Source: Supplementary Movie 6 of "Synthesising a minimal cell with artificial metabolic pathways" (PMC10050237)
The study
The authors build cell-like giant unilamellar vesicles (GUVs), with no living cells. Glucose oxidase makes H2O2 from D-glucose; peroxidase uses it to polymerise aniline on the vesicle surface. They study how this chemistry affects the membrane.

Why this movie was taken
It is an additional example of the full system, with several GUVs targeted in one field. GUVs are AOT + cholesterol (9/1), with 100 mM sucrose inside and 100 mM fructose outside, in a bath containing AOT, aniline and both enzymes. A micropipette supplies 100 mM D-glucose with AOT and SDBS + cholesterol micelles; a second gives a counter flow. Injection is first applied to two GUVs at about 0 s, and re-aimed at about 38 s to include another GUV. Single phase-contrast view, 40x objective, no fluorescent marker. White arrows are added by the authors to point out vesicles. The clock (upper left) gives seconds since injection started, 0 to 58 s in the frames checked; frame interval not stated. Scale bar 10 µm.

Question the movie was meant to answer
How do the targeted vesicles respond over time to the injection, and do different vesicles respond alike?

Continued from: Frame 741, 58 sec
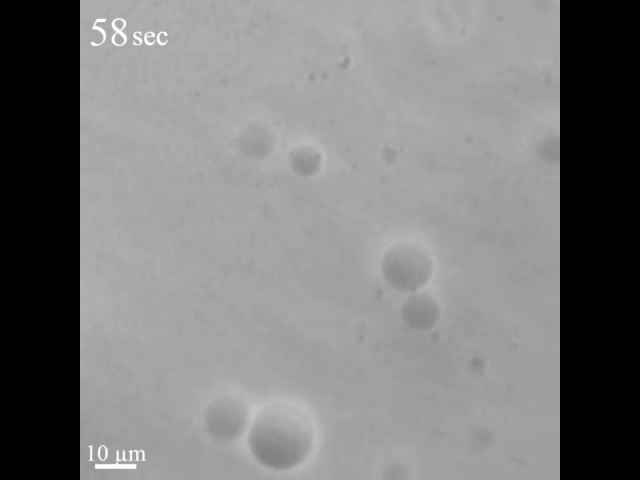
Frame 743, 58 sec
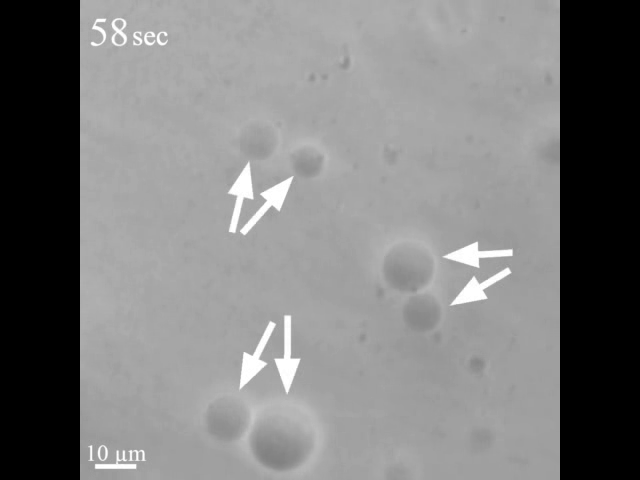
None of the three pairs visibly progresses in division, and with the clock still at 58 s this only shows that the membranes are stable for a fraction of a second. All six compartments stay round and dark with unchanged diameters, so they remain sealed and hold most of their sucrose. The pairs drift by only about 0.3–0.5 µm. Spacing stays near 13 µm for the rebudded division product, 14 µm for the larger original vesicle and 11.6 µm for the newcomer, all within measurement error.

The newcomer's compartments still move together, and a small dark spot persists where they meet. It could be a remaining membrane neck or a trapped polymer–surfactant aggregate; either would fit incomplete separation. The authors' arrows group the spheres into three pairs, suggesting they read each as a division. That does not settle whether fission is complete. Excess volume is common to all the pairs, so it does not by itself rule out the larger vesicle's partner as its product, but its unusual size leaves a neighbour possible.

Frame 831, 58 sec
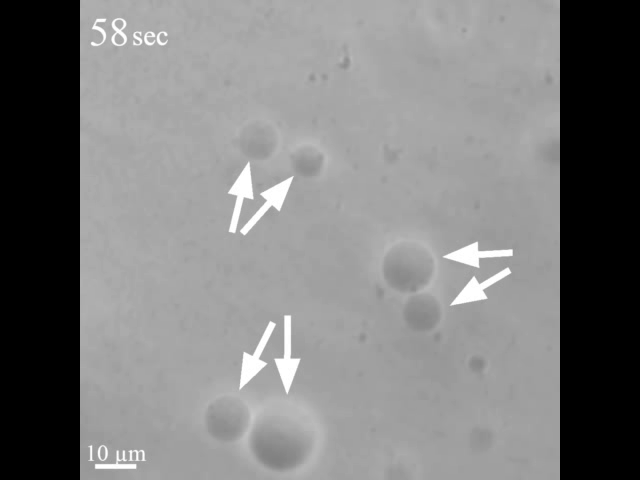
None of the three vesicle pairs changed. All six compartments and even the loose particles keep their places while the clock stays at 58 s, so the movie is most likely held for the arrows. The stillness therefore says nothing about whether necks are closing, membranes are still growing or sucrose is leaking. The dark spot where the newcomer's two compartments meet also persists, but only as the same moment seen again, so it remains either a neck or a trapped aggregate.

This held state is the endpoint the movie offers. Each marked pair consists of round, dark compartments, so the membranes came through the remodelling sealed, with most of their sucrose retained. Both volume and area have grown, and the shared outcome fits area growing faster than inflation could fill it, probably through surfactant and cholesterol uptake. Without a control lacking glucose or enzymes here, this movie alone cannot separate the polymerisation's contribution from that of the micelles.

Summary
These non-living vesicles are sealed AOT–cholesterol bilayers around sucrose. The injected glucose should feed glucose oxidase, whose H2O2 lets peroxidase polymerise aniline on the membrane, while the stream also brings surfactant–cholesterol micelles. The fructose bath is the authors' way to inflate the vesicles, presumably by fructose entering with water. If membrane area outgrows enclosed volume, a sphere must deform or bud. The two first targets stayed round and merely drifted until about 23 s. The smaller (11.2 µm) became uneven at 25–27 s, budded along the viewing axis and showed two spheres of about 9.5–10 µm by 33 s, which needs roughly half again as much membrane and 20–40% more volume. These separated to about 52 µm by 45 s, so fission is likely. The larger vesicle gathered flank material from 29 s, lost its round shape after 35 s, and resolved into two overlapping compartments by 47 s. One first-division product had budded again by 47 s, and the newcomer bulged by 51 s, 13 s after re-aiming. At 58 s all six marked compartments kept dark lumens, arguing against gross sucrose loss. Neither polymer nor micelle uptake was directly visible.

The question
The movie answers this partly. Its marked targets changed from single spheres (0 s for the first, 38 s for the newcomer) to paired compartments, so the broad response is shared. They differ in lag (about 25 s for the smaller vesicle, 11–13 s for the newcomer, 35–47 s from shape loss to pair for the larger), symmetry (near-equal at 33 s, unequal in all three pairs at 58 s) and route, as the larger vesicle first remodelled its flank. Separation is well supported for the first pair, whereas the newcomer's pair still moves together at 58 s. Unequal exposure, stage moves and refocusing blur the comparison, and without controls here polymerisation cannot be separated from micelle supply.

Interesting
1. A first-division product (10 µm) budded again by 47 s into about 9.2 and 7.6 µm spheres, while its sister stayed round and widened from about 10 to 10.5 µm. Inflation may restore part of the volume between divisions, with membrane growth setting when the next one comes. Budding is fairly certain, the second fission less so. A membrane dye and an encapsulated dye, tracked in 3D, would test it.

2. The newcomer's small companion, about 4.4 µm, stayed a single sphere from 38 to 58 s while its neighbour budded. Bending cost or pre-existing tension might limit small vesicles, but it may simply have received less stream. Confidence in a size effect is low. Many vesicles of different sizes under uniform, dye-calibrated flow would decide.

3. Every pair holds more volume than its parent: about 10% for the newcomer, a quarter for the rebudded product, and roughly half for the larger pair (15.6 and 10.8 µm). In the study's movie without the inflation step, summed volumes stay constant within about 5% as vesicles divide, so water entry is the likely cause here. The largest excess might also include a hidden neighbour. Confocal volume tracking with lumen dye dilution would separate the two.

